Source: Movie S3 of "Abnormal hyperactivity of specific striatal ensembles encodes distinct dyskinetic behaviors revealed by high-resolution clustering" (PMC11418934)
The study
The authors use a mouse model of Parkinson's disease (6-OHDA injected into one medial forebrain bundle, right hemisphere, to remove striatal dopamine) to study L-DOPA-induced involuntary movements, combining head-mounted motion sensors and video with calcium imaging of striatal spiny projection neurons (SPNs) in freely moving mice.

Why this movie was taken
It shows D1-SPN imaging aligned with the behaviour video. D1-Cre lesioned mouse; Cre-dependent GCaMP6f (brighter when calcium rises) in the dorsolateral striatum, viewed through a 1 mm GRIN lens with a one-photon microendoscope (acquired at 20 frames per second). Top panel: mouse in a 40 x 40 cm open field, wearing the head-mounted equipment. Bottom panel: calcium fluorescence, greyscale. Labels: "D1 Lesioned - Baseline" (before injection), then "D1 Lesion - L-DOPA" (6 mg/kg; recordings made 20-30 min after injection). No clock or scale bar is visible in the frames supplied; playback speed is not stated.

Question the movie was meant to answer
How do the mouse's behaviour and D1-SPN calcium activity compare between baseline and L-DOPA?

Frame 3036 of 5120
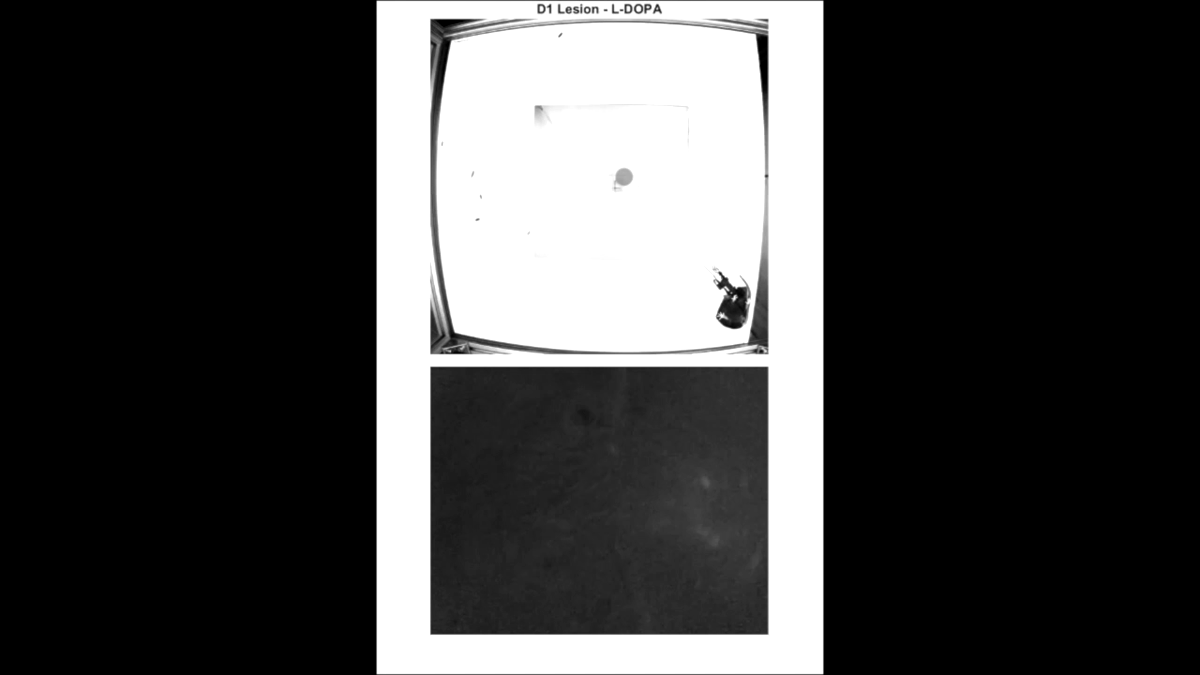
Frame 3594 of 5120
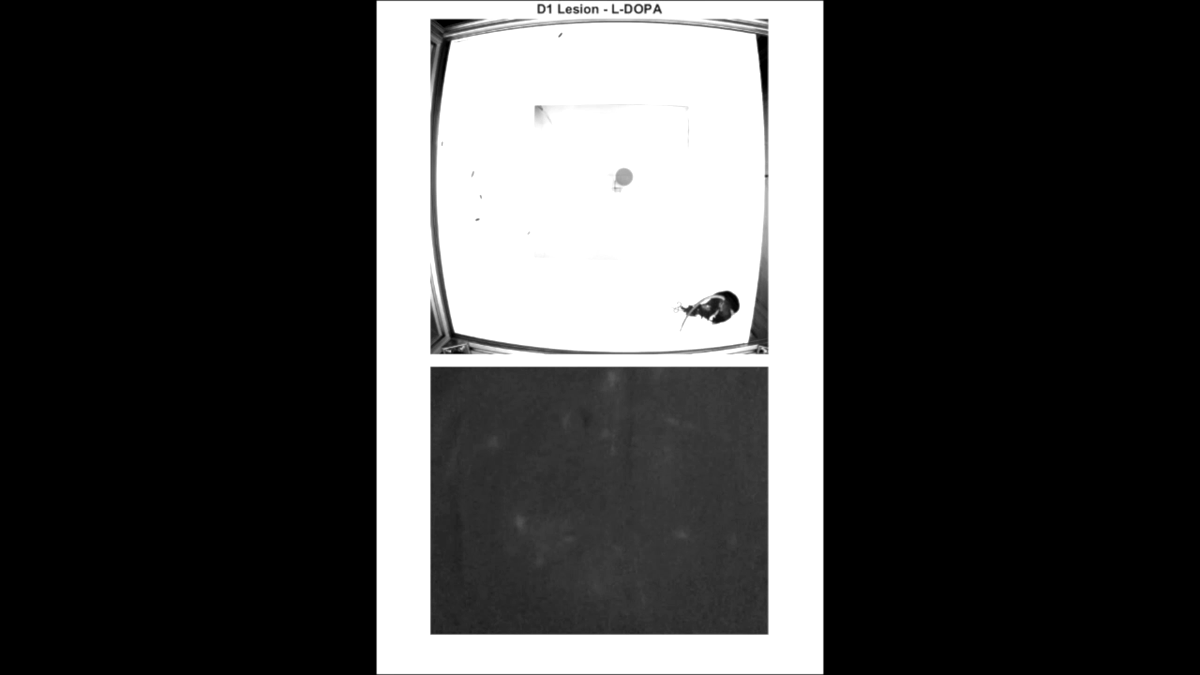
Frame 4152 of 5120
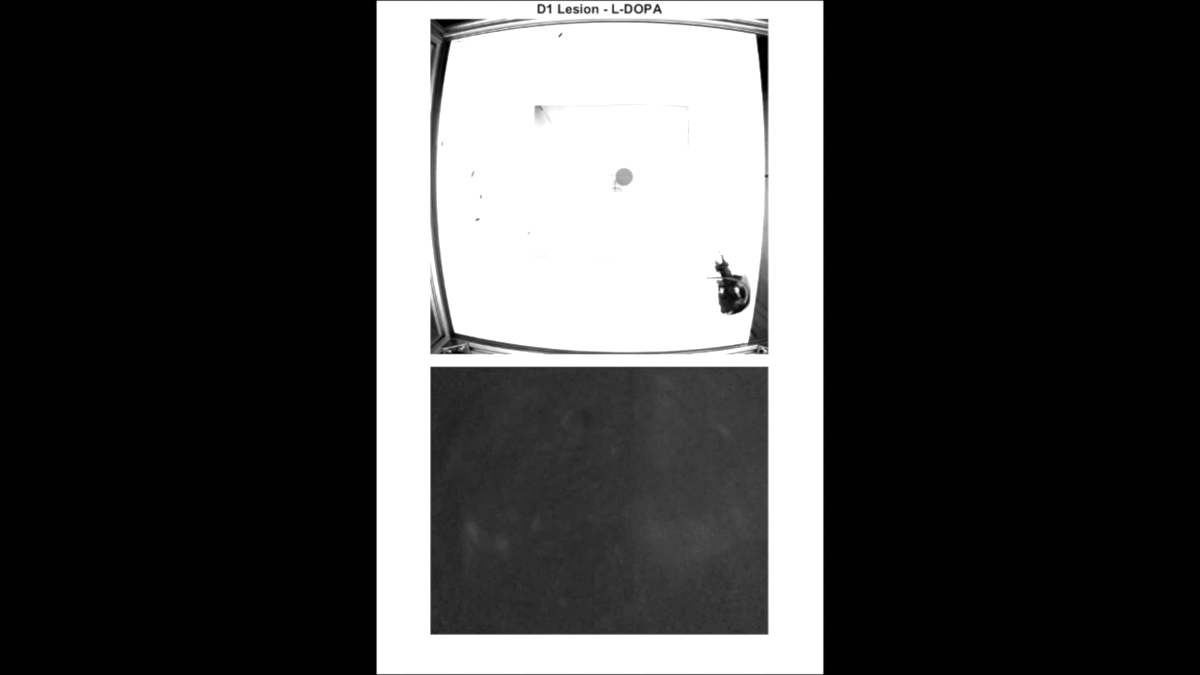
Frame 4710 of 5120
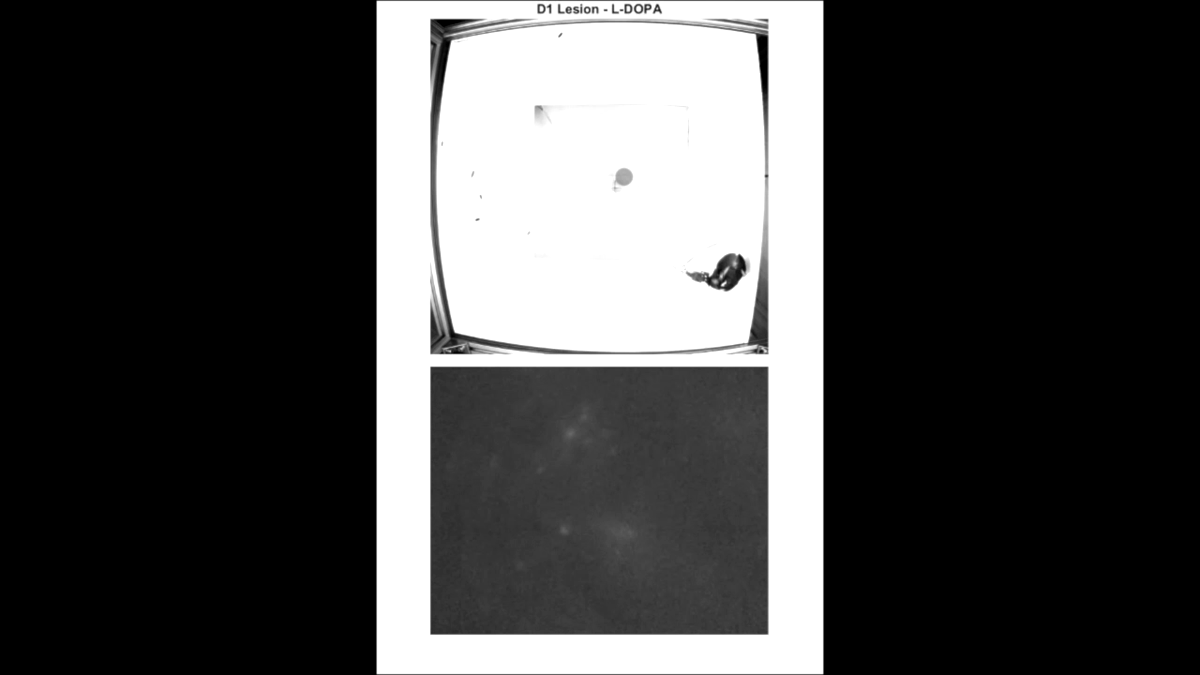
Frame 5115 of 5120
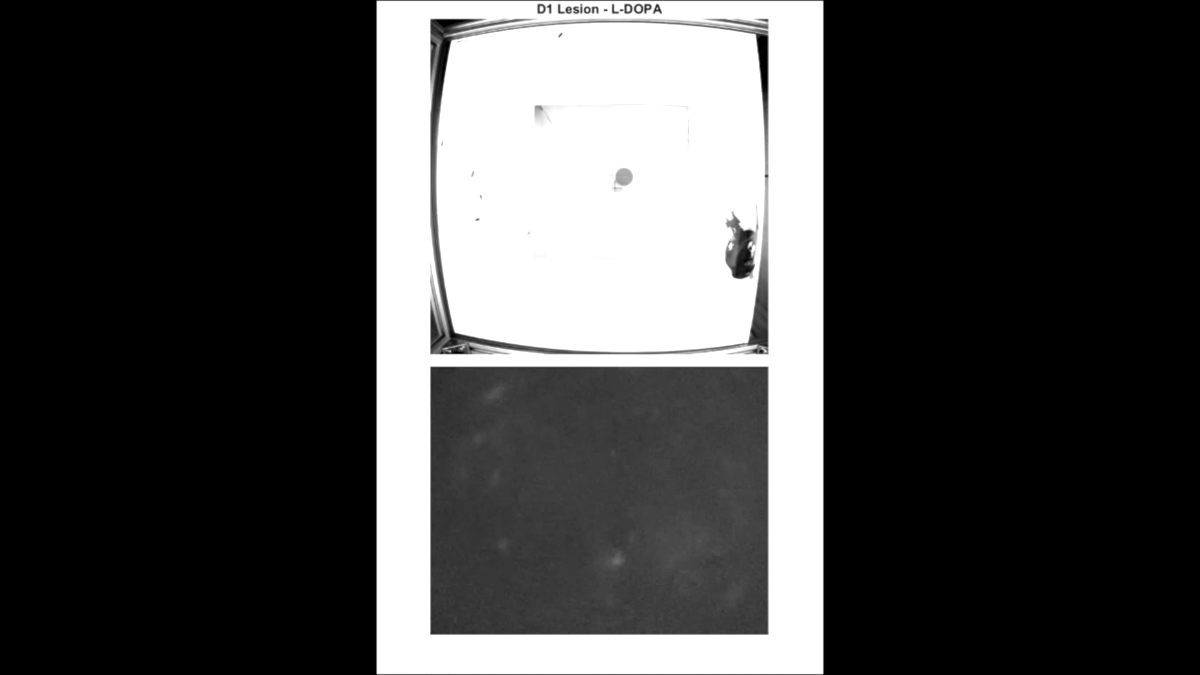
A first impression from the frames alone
A diffuse GCaMP6f hotspot recurs in about the same region while compact D1-SPN sites keep changing. Seen: soft haze returns to roughly the same region at 4107, 4152, 4359, 4710, 4737 and 5115, with a related cluster nearby at 3036, while the compact spots around it differ. At baseline the strongest haze (786, 2406) lies mainly on the other side of the line, although weaker patches appear beyond it (2739). Inference: under L-DOPA a regional signal from dendritic or axonal neuropil, or from a deeper D1-SPN cluster, may be reused from burst to burst even though the in-focus somata turn over. A stable local input zone with changing somatic output would be a different picture from simple random recruitment. Out-of-focus light from a few repeatedly active deep cells could look the same.

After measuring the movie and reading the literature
Recurring calcium haze fits ordinary out-of-focus signal
In one mouse after L-DOPA, a blurred calcium glow returned about seven times to one part of the imaged striatum while different sharp cells lit up, but choosing bursts by other spots gives the same contrast and simulated unrelated deep cells can match it, so it is not evidence for a stable local input zone.

Two limits come first. The tests that would name the source of the haze (two-photon, a calcium-independent channel, axonal GCaMP) cannot be run on this file, and there is no second D1 mouse.

Seen: after L-DOPA the D1-SPN field becomes much hazier, 199 of 229 sampled frames against 23 of 230 at baseline once sharp spots are removed, with similar pixel noise. A patch right of the central vessel brightens in 7 clear episodes, all after frame 4040, and is the field's strongest haze site. Compact sites around it change, 0-3 shared per burst pair. Five of the reader's seven frames fit; 4710 and 3036 are displaced by about 45-55 px, and other patches recur at top right and bottom.

The inference that haze is reused while cells turn over does not hold. Haze maps correlate at 0.73 and cell maps at 0.08 in the chosen bursts, but those bursts were chosen because the patch was bright. The same selection across 165 sites gives 0.68 and 0.07; the patch is at the 62nd percentile. Over all 40 bursts haze r has median 0.12.

A simulation with both controls sharpened this. Independent deep cells reach 0.73 in 5 of 20 runs. With the broad gradient removed, the patch scores 0.42: 18 of 20 independent runs reach it, and all 40 runs with a fixed zone exceed it. Fine texture also differs between bursts while neighbouring frames match, so one hidden cell or a zone of fixed shape is unlikely.

Evidence against my reading: raw 0.73 is above most independent runs, and the real field is more repeatable everywhere (grid median 0.69) than independent cells predict (0.21). A broad left-right component exists. It follows body elongation (r 0.46, p <0.01) while total cell signal does not. Whether that is tilt, neuropil or grouped deep cells is untested.

The best reading is several out-of-focus D1-SPNs and processes, plus that broad component (inference). The D2 movie shows weaker haze that falls after L-DOPA, but is another mouse and cell type.

The paper removes this signal with CNMF-E and reports more active D1-SPNs and co-activity near 30 um; Fig. 4 and Fig. S5 map no haze. PMC11057506 already reports unreliable single neurons, a stable population and spatially correlated background, with a warning about false clusters; the CNMF-E paper describes such background in striatum. The finding is ordinary.

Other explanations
1. Stable local input zone with changing somata (first reader). For: brightest haze site, 7 clear episodes; raw r 0.73 fits a moderate zone (12 of 20 runs at or above it) better than independent cells (5 of 20). Against: plane-removed r 0.42 is below all 40 fixed-zone runs; the patch is unexceptional among sites (62nd-64th percentile); texture not conserved. A weak or shape-changing zone is not excluded. About 8%.
2. One or two deep somata alone. For: compact core at 4546-4573. Against: position, size and texture change. About 5%; may contribute.
3. Motion, tilt or illumination. For: haze PC1 follows body elongation (r 0.46, circular-shift p <0.01) while total compact-cell signal does not (r -0.10, p 0.46); right-side sites are negative, left-side positive. Against as sole cause: strong episodes are localised and fade over frames, shift below 3 px at top hot frames. About 6% as sole cause; a likely contributor to the field-wide component.
4. GCaMP in cortical or thalamic axons: unlikely, Cre-dependent virus injected in the striatum (background). About 1%.
5. Display scaling or repeated frames: similar pixel noise in both segments; listed near-identical frames were title or black cards (list cut at 60).

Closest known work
Nearest: PMC11057506 (opened by passages). Same: striatal microendoscopy in freely moving mice; individual neurons recruited unreliably while the population response is stable; background highly correlated in space (annuli 0.96, somata 0.023), falling over 0-200 um; warns that out-of-focus somata and neuropil can mimic spatial clusters. Differs: sparse labelling, no lesion or L-DOPA. Left as new: only that the same kind of background is seen in one dyskinetic D1 clip.
PMC5871355 (opened by passages): CNMF-E; dorsal striatum GCaMP6f with large, blurry, fast local background from out-of-focus neurons and neuropil. No dyskinesia.
PMC6338468 (opened by passages): cholinergic neuropil signal in striatum reflects collective firing. Other cell type.
PMC8163504 (opened by passages): two-photon; L-DOPA changes dSPN ensemble size after dopamine depletion. Neuropil subtracted.
PMC12844889 (not opened): nearby-SPN co-activity and shared excitatory input.

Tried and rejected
- First haze map kept compact cells and mixed their blur into the haze; replaced by grey opening.
- 0.73 vs 0.08 looked strong until the same selection was applied elsewhere.
- Cell map blurred to haze scale still gave r about 0; this is against a haze made from the visible cells alone, but not against unseen deep cells.
- Choosing bursts by one compact cell gives local-patch r 0.47 and whole-map r 0.07: local recurrence with changing surroundings follows from selection.
- First simulation was small and lacked a fixed-zone control; replaced by a check. An earlier attempt returned no output.
- Simulation limits: invented event rates, blur widths and zone size; results depend on them.
- Motion energy vs patch r 0.28 had no null and is not used. Some shift estimates failed (95th percentile 60 px), so only hot-frame values are quoted.

